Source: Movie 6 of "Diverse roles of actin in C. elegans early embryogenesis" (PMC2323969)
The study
The authors deplete actin, polarity (PAR) proteins and actin regulators by RNAi in Caenorhabditis elegans, and film filamentous actin (F-actin) live in early embryos.

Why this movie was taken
It is the reference movie of the GFP::MOE strain, with no RNAi named in the caption, against which the RNAi movies are compared. The embryo expresses GFP fused to the F-actin-binding domain of Drosophila Moesin, so green marks F-actin-rich structures; unbound GFP may add a diffuse background. There is one panel and one channel, showing a single embryo. According to the methods, cortical GFP::MOE imaging was done by spinning disk confocal with a 63x objective, taking a 7-step z-stack (1 µm steps) at the cortex every 10 s, shown as a maximum projection; experiments were at 25°C unless noted. That this exact interval applies to every frame of this file is assumed, not stated. The first and last frames show no clock, scale bar or labels, and which end of the embryo is anterior is not marked.

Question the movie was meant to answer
How are F-actin structures at the cortex organised and distributed, and do their form and position change over time during early embryogenesis?

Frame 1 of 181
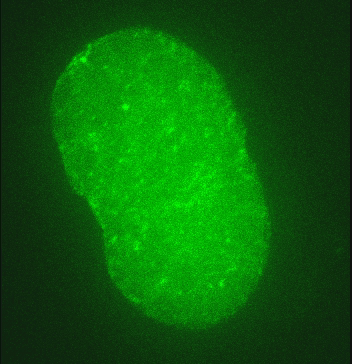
This is a C. elegans early embryo, apparently still one cell, since no cell boundary crosses it. Beneath its plasma membrane lies the cortex, a thin layer of F-actin, crosslinkers and non-muscle myosin II. GFP::MOE binds the filaments without reporting myosin or contraction directly. In earlier work on wild-type zygotes, actomyosin contracts throughout the cortex after meiosis. A cue from the sperm centrosome then relaxes the future posterior, cortex flows anteriorly and carries anterior PAR proteins with it, and the same machinery later builds the cytokinetic ring. This movie provides the reference for how F-actin form and position change, against which the depletions can be judged.

At this moment the cortex holds little visible higher-order actin: small puncta and short wisps are scattered over both halves at similar density, with no dense meshwork, obvious cap or continuous ring. The diffuse signal between them probably includes unbound probe. The cortex is nevertheless probably contracting, because the flanks are uneven and indented, more deeply on one side (about 3% of the embryo's length), as in ruffling or an early pseudocleavage furrow; an irregular shape after fertilization could look similar. No strong F-actin band joins the indentations. A brighter F-actin patch with a short projection marks one end, possibly near a polar body, but one frame cannot establish that or which end is anterior. Nor can it say whether the cell has already polarized, since F-actin shows no clear asymmetry yet.

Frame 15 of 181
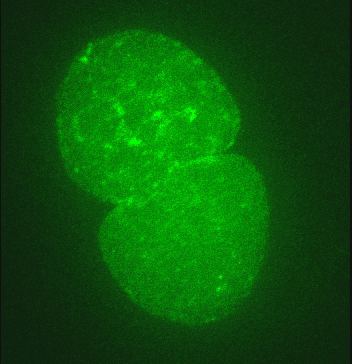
The zygote deepens a pseudocleavage furrow while its cortex becomes asymmetric. Within about 90 s of frame 1 (assumed 10 s interval) the deeper flank indentation goes from about 3% to 9% of the embryo's length and the other from about 1% to 4-5%, giving two rounded lobes. At first several small folds ripple across the middle, including a second oblique ridge at frames 5-6, and then one furrow remains, lined by thin F-actin over much of its length. It also drifts toward the end with the persistent patch, which a division plane fixed by a spindle would not be expected to do. In other zygotes such a furrow forms at the border between a contractile anterior and a relaxed posterior cortex (PMC9799973). A shallow cortical view cannot by itself exclude a complete division.

Short F-actin pieces and oblique ridges gather near the furrow first, without forming a thick continuous band. Coarse clusters then build up in the lobe with the patch, around actin-poor gaps, while the other lobe stays smooth with only scattered puncta. In other wild-type embryos, actin is enriched anteriorly, so the clustered lobe is probably anterior and the patch fits a polar body. Both local assembly and cortical flow could produce the clusters.

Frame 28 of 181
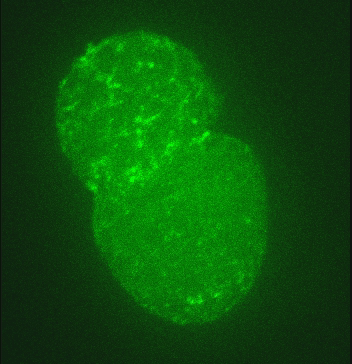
The zygote keeps a mobile pseudocleavage furrow, and its actin-rich half shrinks while the smooth half swells. The boundary moves toward the putative polar-body end, so the anterior lobe drops from about 51% to 44% of the visible area in about 130 s (assumed interval). The cleft on one flank becomes shallower, to about half its depth, and the F-actin line between the halves breaks into short streaks and clusters. Cytoplasm moving between connected halves would explain the size change, although a different cortical view could mimic part of it.

In the actin-rich half, probably anterior, coarse clusters form, vanish and reappear elsewhere within about 20 s, suggesting rapid assembly and disassembly, with contraction probably gathering filaments. By the end, clusters and short elongated bundles fill more of it, including the furrow edge. The opposite cortex stays smooth except for small puncta collecting near its pole. In other wild-type zygotes, anterior flow maintains such asymmetry, but I cannot track individual clusters here.

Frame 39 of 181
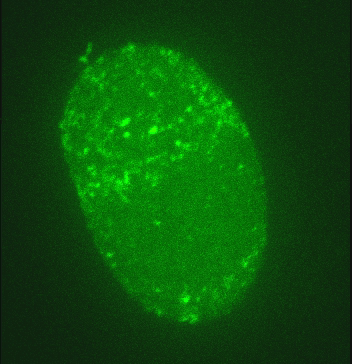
The zygote relaxes its pseudocleavage furrow while keeping its cortical asymmetry. The deep cleft flattens within about 40 s (assumed interval), and by frame 35 one smooth ellipse remains with no boundary across it, so the two lobes had stayed one cell. Complete reversal is the expected fate of a pseudocleavage furrow. Contractile tension there probably falls, letting cytoplasm and cortex even out the shape.

The F-actin cap outlasts the furrow, so the asymmetry does not depend on the constriction; the clusters in fact become denser once the cleft is gone. In other wild-type zygotes, PAR proteins maintain such domains. Within the cap, short bundles and clusters keep rearranging, and by frame 39 a few compact foci stand out among finer pieces. The opposite cortex remains sparse, except for puncta at its pole and nearby flanks. As the cap end recedes, the persistent patch stays in place outside it, strengthening the polar-body reading and supporting that end as anterior.

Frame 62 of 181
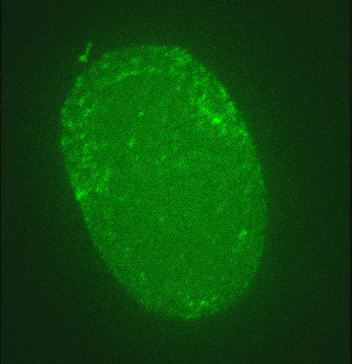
The zygote is probably dismantling the coarse F-actin of its anterior cap while keeping the polarity boundary in place, as it moves from pseudocleavage toward mitosis. Foci over the middle of the cap fade first. A thin, broken line briefly marks the cap edge at frame 43, and by frames 51-54 the strongest clusters sit on both flanks near that edge. These also weaken by frame 62 (about 230 s in all, assumed interval), leaving finer pieces and a faint arc near the anterior end. The edge on the flanks barely shifts and no furrow forms, so large-scale flow seems to have slowed. Posterior puncta dwindle too.

In other wild-type zygotes, large actomyosin foci dissolve after pseudocleavage as PAR domains enter maintenance, probably through reduced RhoA activity. Bleaching alone is unlikely because the diffuse signal persists, but focus drifting below the cortex could exaggerate the central clearing.

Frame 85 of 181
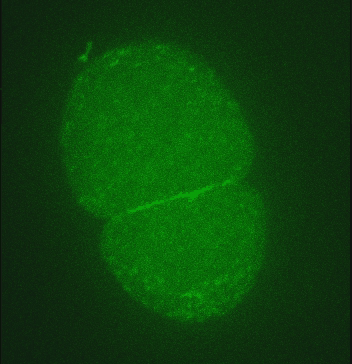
The zygote divides, building a cleavage furrow as its cortex loses the last of its coarse F-actin. Flank clusters are still faintly visible at frame 67 and nearly gone by frames 68-69, just as the first indentation appears; by frame 70 both flanks are cleft and a faint, diffuse F-actin band begins to cross the cell. It spans the furrow by frame 73 and narrows to a sharp line by frames 76-77, about 70 s after furrowing starts (assumed interval). In other zygotes, spindle signals activate RhoA at the equator, driving formin-dependent actin assembly and myosin contraction; flow may also add filaments.

Unlike the pseudocleavage boundary, this line persists through frame 85, so division is probably complete. The line probably now marks two apposed cortices. The small thickening on it at frame 85 is absent from frames 80-83, so it is more likely a fresh local accumulation than a remnant of the ring. The larger anterior cell is AB, the smaller P1. From frame 77, puncta return at P1's posterior, forming clusters and a short arc, while AB regains only sparse pieces. Contractility may be resuming at mitotic exit, unevenly between the sisters.

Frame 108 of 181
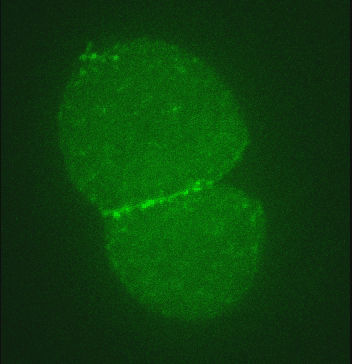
The two sisters have probably settled into interphase, and their most stable F-actin is now at the AB-P1 contact. The once-even line breaks into short segments by frame 89. From about frame 93 it carries bright foci that change position and strength between frames, so the contact is remodelled rather than simply left over from the ring. In other embryos, E-cadherin accumulates at this contact and couples to cortical actin, but two apposed cortices and projection could also brighten it. The contact bows slightly into AB around frames 93-102 and is nearly straight by frame 105, so AB does not yet push into P1.

P1's posterior arc disperses by about frame 93 (roughly 80 s, assumed interval), so its reassembly was brief. AB shows only isolated foci: one strong, short streak at frame 97, gone by frame 99, and then from frame 101 clusters beside the putative polar body that shift and change strength through frame 108, perhaps a local response to it. By frame 108 the cleft is wider on one flank and nearly closed on the other, probably through uneven cortical tension or a shift of the cells within the eggshell. Neither cell has started a furrow.

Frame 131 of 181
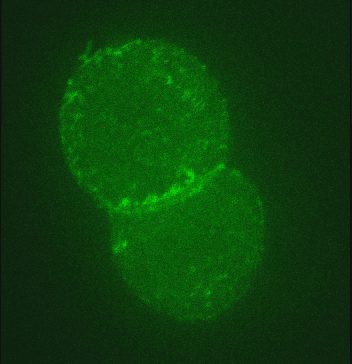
AB rebuilds a contractile-looking cortex while P1 stays comparatively quiet, so the sisters' actin cycles are out of step. From about frame 114 small foci spread over AB, and by frames 119-123 (about 50-90 s later, assumed interval) short bundles join them. Meanwhile AB loses its angular shoulder beside the cleft and rounds up, and by frames 126-131 the contact bows toward P1. In other two-cell embryos AB's higher cortical tension and pressure produce the same bulge late in the cycle (PMC3254656), so rising AB tension is probable here. No furrow confirms mitotic entry yet.

Clusters gather along AB's side of the contact by frames 120-123. By frame 131 AB's middle has largely cleared, leaving F-actin around its margin and beside the contact. Cortical flow or local turnover could do this, though a tilted contact or focal shift could contribute. P1 gains only a brief flank cluster and sparse posterior puncta.

A compact, very bright focus forms beside the putative polar body by frame 110, moves into AB by about a tenth of the embryo's length by frame 119, lingers, stretches into a short streak by frames 126-127 and is gone by frame 129, about 3 min in all. The external patch does not move, so this is separate, probably a local burst of actin assembly. A companion movie of the same strain, titled actin comets, shows a similar bright focus near the external patch that sends out a streak, so it may be of that kind.

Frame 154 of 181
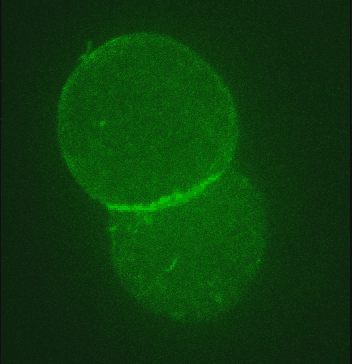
AB probably rounds up for mitosis, and its cortex changes from coarse actin clusters to a thin, even layer. Clusters stay prominent through frame 135, including a bright focus near the putative polar body at frames 133-135, then thin out gradually from about frame 139, with small foci persisting until about frame 150. By frame 154 (about 190 s after frame 135, assumed interval) AB is nearly circular with a smooth, faint F-actin rim and almost no foci. The zygote also lost its coarse actin before cleavage, so AB may be repeating that cycle. Its wider outline could also mean a deeper view, which would exaggerate the clearing and the rim.

The AB-P1 contact instead gains F-actin relative to the diffuse signal. Its ragged band, with clusters on AB's side, compacts to about half its width into a sharp line by frame 154, and it stays bowed toward P1 throughout. AB's higher tension or pressure could keep it bent, although a changed contact tilt could narrow it too. P1 keeps sparse puncta near the contact and posterior, plus one short actin streak at frame 154 that resembles the comets filmed in this strain.

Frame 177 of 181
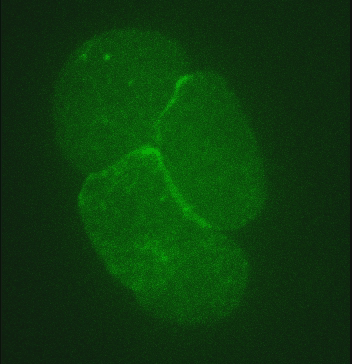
AB divides, confirming that its rounding and loss of coarse actin were preparation for mitosis. The change is abrupt: between frames 155 and 157 (about 20 s, assumed interval) AB stretches and becomes angular, and the AB-P1 contact flips from bowing toward P1 to peaking into AB, before a distinct furrow exists. In other embryos this contact flattens before AB's cytokinesis (PMC3254656), so AB has probably lost its pressure advantage or is bent by its elongating spindle. Diffuse F-actin spreads across AB's middle at frames 156-159, a notch opposite P1 is clear by frame 160, and a line follows along the cleft by frames 166-168 (about 60-80 s after the notch). The daughters are probably ABa, beside the putative polar body, and ABp, which shifts posteriorly along P1.

F-actin concentrates where the three cells meet, then thins by frame 177, as the junction's cortices probably adjust. ABp's actin patch at its P1 edge comes and goes within tens of seconds.

P1 builds a burst of clusters beside the contact and along one flank at frames 156-160; they mostly fade by frame 177. This resembles the zygote's anterior cap and may mark P1's own polarization. P1 then lengthens, with a diffuse F-actin patch and a slight flank indentation, probably the start of its delayed cytokinesis.

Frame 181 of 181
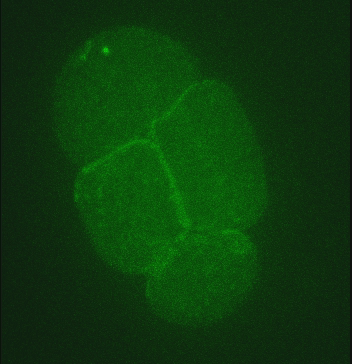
P1 is now dividing, confirming the delayed cytokinesis suspected in the last note: its flank notch becomes distinct at frame 178, about 180 s after AB's (assumed interval). Its diffuse F-actin patch organises into a broad band within about 40 s, while the notch sharpens. By frame 181 the band links that notch to the ABp contact, outlining a larger daughter, EMS, and a smaller posterior one, P2. In other zygotes and P1 cells, PAR-dependent spindle displacement makes division unequal, and RhoA drives actin assembly at the furrow. The band is still wide, so the ring may be closing or tilted to view, and completion is not shown.

The furrow meets ABp at a new junction, splitting P1's old contact: the EMS side straightens and stays F-actin-rich, whereas the P2 side is faint except for an arc at its outer edge. The ABa-ABp line thins but persists, supporting completed AB division. The four cells approach a rhomboid arrangement, probably set by their oblique divisions within the confining eggshell.

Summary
The zygote uses one cortical F-actin system to polarize, change shape and divide. Times assume 10 s per frame, about 30 min in all. Scattered puncta and wisps (0 min) gave way to coarse clusters in the probable anterior half as an already indented cell formed a deep pseudocleavage furrow (by 2.5 min). The furrow moved anteriorly, then relaxed by about 6 min, but the actin cap outlasted it, so the asymmetry did not need the constriction. Coarse clusters then faded (7-11.5 min), and a diffuse equatorial band narrowed to a line separating AB from P1 (11.5-13 min). Between divisions AB rebuilt foci and bundles, then rounded with a smooth, thin F-actin rim (25.5 min). AB furrowed from about 26.5 min and P1 about 3 min later; P1's closure is not shown. In other embryos, PAR proteins position the actomyosin network and RhoA drives contraction; probably both act here, but GFP::MOE reports F-actin only, so neither they nor myosin were seen.

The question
The movie answers it clearly for coarse structures and partly for fine dynamics. Cortical F-actin forms puncta, short bundles, clusters, furrow bands and contact lines, and both form and position change with the cell cycle. The zygote starts with scattered actin (frame 1), then concentrates clusters in the anterior cap, with a sparse middle and a few posterior puncta (frame 39). These disperse as cleavage approaches (frames 43-68), after which actin is strongest at the AB-P1 contact (frame 85). AB repeats this dispersal (frames 139-154), and frame 181 shows actin at the contacts and P1's furrow. One embryo, falling signal, changing focal depth and untracked clusters leave variability and flow versus turnover unresolved.

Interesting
1. The zygote and AB each lost coarse clusters before furrowing (frames 43-68 and 139-154). Cell-cycle control may remodel the cortex for mitosis. I am fairly sure of the pattern, less of the cause. Filming GFP::MOE with a chromosome marker, then delaying mitotic entry, would test it.

2. The AB-P1 contact gained F-actin relative to the diffuse signal as AB's free cortex cleared (frames 135-154). It bowed slightly into AB at first (frames 93-102), toward P1 from about frame 126, then flipped to peak into AB within about 20 s (frames 155-157), before AB's furrow. In other embryos, AB's higher cortical tension bends the contact toward P1 and it flattens before AB divides (PMC3254656). Adhesion may protect contact actin. The curvature change is clear, but its mechanics here are inferred. E-cadherin depletion, laser cuts and full-depth stacks would test this.

3. Compact, bright foci recurred near the putative polar body in AB (frames 101-135), one moving into the cell and stretching into a streak (frames 110-128), and one lies in ABa at frames 176-181. A companion movie of this strain shows actin comets, including a bright focus near a similar external patch, so these may be comet-like bursts of assembly. Polar-body uptake is less likely in AB, since it is usually completed about 5 min after the four-cell stage (PMC11581207). Faster imaging with membrane and chromatin markers, and Arp2/3 depletion, would distinguish these.

